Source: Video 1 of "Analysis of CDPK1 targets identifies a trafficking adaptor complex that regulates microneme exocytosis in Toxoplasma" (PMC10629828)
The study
The authors look for proteins phosphorylated through CDPK1, a calcium-dependent protein kinase of the parasite, and ask what some of them do. Part of the work is live imaging of micronemes, the parasite's secretory organelles, in parasites still inside a host cell. Parasites carry CLAMP, an integral microneme protein, fused at its own gene to mNeonGreen (CLAMP-mNG).

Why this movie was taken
It belongs to a set testing zaprinast, a drug that raises parasite calcium, with or without the CDPK1 inhibitor 3-MB-PP1. This is the vehicle-only condition: DMSO as pre-treatment (30 min in the inhibitor experiment) and DMSO again in place of zaprinast. The text gives about 1 min of baseline before the addition; the frames shown carry no mark for it. Single panel showing a group of parasites; the colour scale appears to be signal intensity (dark purple low, yellow-white high). Printed clock 0 to 190 s; scale bar 5 µm. Many file frames are repeats (about 72 distinct of 234).

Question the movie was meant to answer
How is the CLAMP-mNG signal distributed within each parasite, and does its distribution or brightness change over time?

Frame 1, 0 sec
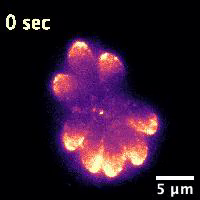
These are intracellular Toxoplasma tachyzoites, probably the progeny of one invader, arranged as a rosette in a parasitophorous vacuole inside an unlabelled host cell. Each parasite stores adhesins and other invasion and egress proteins in micronemes, small rod-shaped organelles packed into its apical third. CLAMP-mNG sits in the microneme membrane, so its signal reports where these organelles are. From other work, a rise in parasite calcium activates CDPK1, which promotes microneme exocytosis at the apical tip, and the released proteins support egress, motility and invasion. Zaprinast would trigger that rise. Here the parasites receive only DMSO, so the movie tests whether micronemes stay put without the stimulus.

At the start the parasites look quiescent and loaded with micronemes. Eight apical caps of CLAMP point outward, three in one cluster and five in the other, while the basal halves converge on a dim centre. Within each cap the signal peaks near the tip but spreads back along the sides as a grainy gradient, as expected for a reserve spread through the apical cytoplasm rather than gathered at a single point. The few small puncta in the centre, near the basal ends, may be material in the residual body, though this marker cannot settle that. Differences in brightness between parasites probably reflect tilt and focal depth.

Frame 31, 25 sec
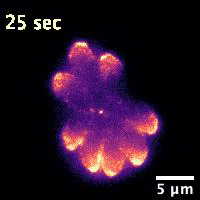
The parasites remain at rest and keep their microneme reserve, as expected if this is still the baseline minute. All eight stay in place with CLAMP in broad apical caps, and none draws its signal into a single apical spot or begins to leave the vacuole.

Within the caps the pool is not completely still. In the parasite on the outer side of the three-member cluster, a rounded cap gradually becomes a lopsided wedge, and in several others the signal now follows the tip and flanks more clearly, with a dimmer interior. Micronemes may be shifting along the cortex, where other work places them beside the subpellicular microtubules, but a slight tilt or focal change would look similar.

The caps also dim modestly across the group; bleaching or focal drift explains this more simply than secretion. The brightest central punctum stays put while its fainter neighbours vary, compatible with material held in a residual body.

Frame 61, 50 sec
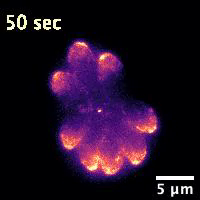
The parasites still hold their micronemes in reserve, and the pool inside each cap keeps rearranging without any net move to the tip. All eight stay in the rosette, as expected before any calcium stimulus.

The clearest change is in the two neighbouring parasites at the far end of the five-member cluster. The bright streak of CLAMP along their adjoining flanks shortens from its basal end, and one of them now shows signal at the tip and sides around a dimmer interior. The parasite at one end of that cluster briefly extends a tail of signal basally along one flank, then loses much of it. The lopsided wedge noted earlier has rounded up again, so it was not a lasting redistribution. Such back-and-forth changes suggest micronemes shifting locally, perhaps along the cortex, though slight rocking of the parasites could contribute.

The caps dim further, most simply by bleaching. The bright central punctum remains sharp, which argues against a large focal drift.

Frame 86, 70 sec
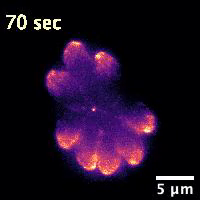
The parasites keep their micronemes in broad apical caps as the clock passes the approximate time of DMSO addition, so the vehicle has so far triggered no apical gathering or egress. The addition is not marked, and only about 10 s may have passed since it.

The one abrupt change comes between 65 and 70 s, when the rosette shifts sideways: the three-member cluster and the central punctum by roughly half a micron, the far end of the five-member cluster by only 0.1 to 0.3 µm. Parasites gliding out would head in their own apical directions, so this is more likely a passive nudge that briefly strains the vacuole, perhaps from adding liquid.

Within the caps, local reshaping continues without a shared direction. The middle parasite of the five-member cluster fills in its dim interior. One parasite in the three-member cluster, which has carried a bright patch near its tip since before the shift, shows it as a more compact spot at 70 s. Its tip is no brighter relative to the rest of its cap, so a slight change of tilt or focus could produce this as readily as microneme movement.

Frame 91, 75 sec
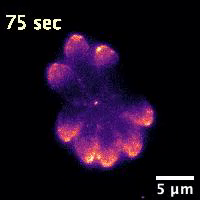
The whole vacuole is carried along while the parasites stay at rest with their micronemes loaded, so there is still no sign of a calcium-type response. All eight parasites and the central punctum move nearly the same way by almost 1 µm in 5 s, more than in the previous step. The three-member cluster travels tip-first and the five-member cluster base-first, which rules against coordinated gliding and fits passive displacement of the host cell or stage, probably as DMSO is added.

Several caps change outline at the same step. Neighbouring caps in the five-member cluster look narrower and more pointed, one with a compact bright patch near its tip, while basal haze fades in the three-member cluster. Because these changes accompany the jolt, a new tilt or focal plane is the simplest cause, though local microneme movement is possible. The tip spot seen at 70 s persists, but other caps remain broad, so there is no general apical gathering.

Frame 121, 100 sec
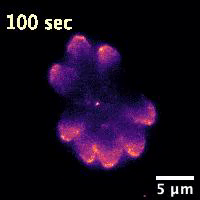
The parasites settle after the jolt and stay at rest, with micronemes still spread through broad apical caps about 40 s after the likely DMSO addition. All eight keep their places and drift together by only about 0.2 µm. The compact tip patch in the five-member cluster softens by 85 s, whereas the one in the three-member cluster stays as a bright patch near the tip without growing. Neither was the start of apical gathering across the rosette; whether micronemes dispersed or left the focal plane in the first is unclear.

The pool still shifts locally. In the outer parasite of the three-member cluster, CLAMP changes from a fairly even cap to a patch near the tip and outer flank at 80 s, then wavers between more even and more tip-weighted from frame to frame. Between two neighbours in the five-member cluster, the seam along their adjoining flanks is present throughout and briefly sharpens at 100 s. Cortical microneme movement or slow rolling of the parasites could explain both.

The caps dim gradually throughout the rosette, which still fits bleaching better than a burst of secretion.

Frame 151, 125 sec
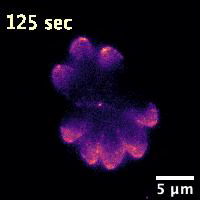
The parasites keep their micronemes in reserve about a minute after the likely DMSO addition, although zaprinast in other work raises parasite calcium rapidly (PMC4850295), so a stimulus would be expected to have acted by now. All eight hold their places, and each cluster still carries CLAMP in apical caps that grade back along the sides. The rosette drifts by about 0.4 µm, and a spot well outside it moves the same way, so the sample is drifting rather than the parasites gliding.

Local reshaping continues without a shared direction. The outer parasite of the three-member cluster loses much of its flank patch but keeps a small bias toward the tip, while its middle neighbour's bright rim shrinks to a small spot at the tip. In the five-member cluster, the seam between two neighbours is less sharp than at 100 s, and one parasite's compact patch becomes a band along its flank.

Caps and central punctum both fade. Bleaching fits this best, because microneme secretion should not dim a basal punctum.

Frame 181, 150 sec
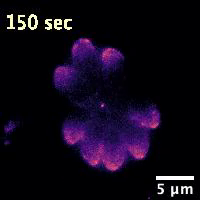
The parasites stay at rest with their microneme reserve in place, roughly 90 s after the likely DMSO addition, so the vehicle alone still triggers neither egress nor a rosette-wide gathering of CLAMP at the tips. All eight keep their places while the rosette and the distant outside spot drift together by about 0.3 µm.

Local reshaping remains uncoordinated. In the three-member cluster, one parasite's compact tip spot spreads into a broader patch, while the middle parasite keeps a narrow tip band until 145 s and then loses contrast. In the five-member cluster, the seam between two neighbours dims only along with the caps beside it, so its micronemes have not clearly moved. Several caps there look more tip-weighted, but bleaching of their dim flanks could produce that without microneme movement.

A faint CLAMP-like signal in two pieces, a small body and a dot beside it, appears outside the rosette only at 150 s. It did not come from a departing member, and may be a stray parasite or debris entering the focal plane.

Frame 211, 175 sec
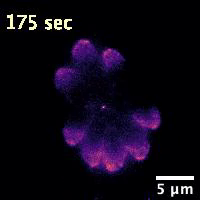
The eight parasites stay at rest with their micronemes in reserve nearly two minutes after the likely DMSO addition. None leaves the vacuole, and there is no shared gathering of CLAMP at the tips.

The faint object outside the rosette now looks more like a moving extracellular tachyzoite than static debris. At 155 s it is elongated along its path, with a brighter patch toward the leading end, as expected for apical micronemes, and a small dot about 2 µm behind. A dim patch, probably the same object out of focus, then passes the three-member cluster and is gone by 175 s. It covers roughly 13 µm in 20 s, in uneven steps, while the rosette barely drifts, so it moves independently. Slow gliding is plausible, but passive flow is possible. The brief haze and altered tip in the middle parasite of that cluster at 170 s probably reflect overlap with it.

A second, fainter haze begins to fringe the far tips of the five-member cluster at 170 to 175 s. Its source cannot be told yet: another object out of focus, or CLAMP outside the parasites.

Two neighbours in that cluster keep CLAMP along their adjoining flanks, and one tip spot brightens at 175 s, continuing the local reshaping.

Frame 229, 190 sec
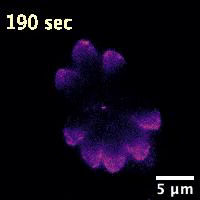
The parasites end the movie at rest and still loaded with micronemes, a little over two minutes after the likely DMSO addition. All eight keep their places, and CLAMP still forms broad apical caps that grade back along the sides.

Local reshaping stays uncoordinated. The tip spot that brightened at 175 s in the five-member cluster spreads gradually into an even cap by 190 s, and two neighbours there also become more even. At one end of that cluster a parasite fills in its dim interior, while at the other end one shows CLAMP along both flanks around a dimmer middle. In the three-member cluster the middle and outer parasites instead become more tip-weighted. This could be a small group of micronemes held near the apex, but their dim rear parts are also fading toward black, which exaggerates the contrast.

The haze outside the five-member cluster grows from 180 s and works its way along, from one parasite's tip to the flank of the next by 190 s, about 3 to 4 µm in 10 s. Such travel fits a second out-of-focus object passing better than CLAMP released from one tip, though its shape is not resolved.

Over the whole movie the caps dim smoothly, with no step that marks secretion. The central punctum also fades, clearly only after the jolt and no faster than the caps. Bleaching explains this most simply. Handling and vehicle alone therefore produced no lasting apical relocation of CLAMP across the rosette.

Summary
Intracellular tachyzoites store invasion and egress proteins in apical micronemes. In other work, rising parasite calcium activates CDPK1 and promotes microneme release at the tip. Here eight parasites receive only vehicle, and they keep that reserve throughout.

At 0 s CLAMP forms eight outward-facing caps, brightest near the tip and grading back along the flanks, while the basal halves converge on a dim centre with small puncta. Local tip patches and flank streaks wax and wane without a shared direction. Between 65 and 75 s the rosette and central punctum are carried together by about 1 µm, first sideways and then at right angles, probably a passive jolt from adding DMSO, and the caps reshape briefly. From 80 to 190 s the parasites stay in place and no rosette-wide apical gathering or egress follows. An independent object with CLAMP-like signal passes between about 150 and 170 s at roughly 0.65 µm/s, and a second, out-of-focus haze travels along the outside of the five-member cluster from about 170 to 190 s. The caps dim steadily throughout, most simply by bleaching.

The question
Each parasite carries CLAMP-mNG in a broad, graded apical cap, with little signal basally. The frames at 0, 50, 100, 150 and 190 s show this clearly, and all eight caps persist at 190 s. No lasting concentration at the tips develops across the rosette. In the companion zaprinast movie, by contrast, most caps draw into compact apical points between 83 and 89 s and parasites begin to leave by about 121 s, so a response of that size would have been seen here.

Brightness clearly falls, beginning before the likely addition and with no secretion-like step after it; the caps end at roughly a third of their starting display level, and another vehicle-only movie of the set fades at least as much. The movie answers why only partly. The basal punctum also fades after about 80 s, which favours bleaching, but before about 65 s it sits near the top of the display scale and cannot be compared, and slight focal drift or low-level secretion cannot be excluded. Fine redistribution is also only partly answered, because tilt, fading of dim flanks and the jolt could mimic it.

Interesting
A bright CLAMP punctum stays near the converging basal ends from 0 to 190 s. It could be microneme material left in a residual body after division, where other work finds microneme vesicles stored and sorted (PMC6744512), or a vesicle in one parasite. I am sure it persists but unsure of its identity. Co-imaging a residual-body or parasite-surface marker with a second microneme protein would test this.

CLAMP marks the adjoining flanks of two five-member-cluster neighbours in every frame. The streak loses its basal end between about 35 and 50 s and sharpens briefly at 100 s, but shows no clear cycle. Micronemes may be held along cortical microtubules and shift a little in resting parasites. Confidence is low, since rolling could explain it. Fast volumetric imaging with a cortical reference marker, with and without microtubule disruption, would separate these.

The middle parasite of the three-member cluster has a bright tip band from 0 to 190 s, varying in contrast, and its outer neighbour also becomes more tip-weighted after about 175 s. This could be a small apically held microneme pool, or simply orientation and fading of the dimmer rear; confidence is low. Super-resolution imaging with a conoid marker across many resting vacuoles would help.

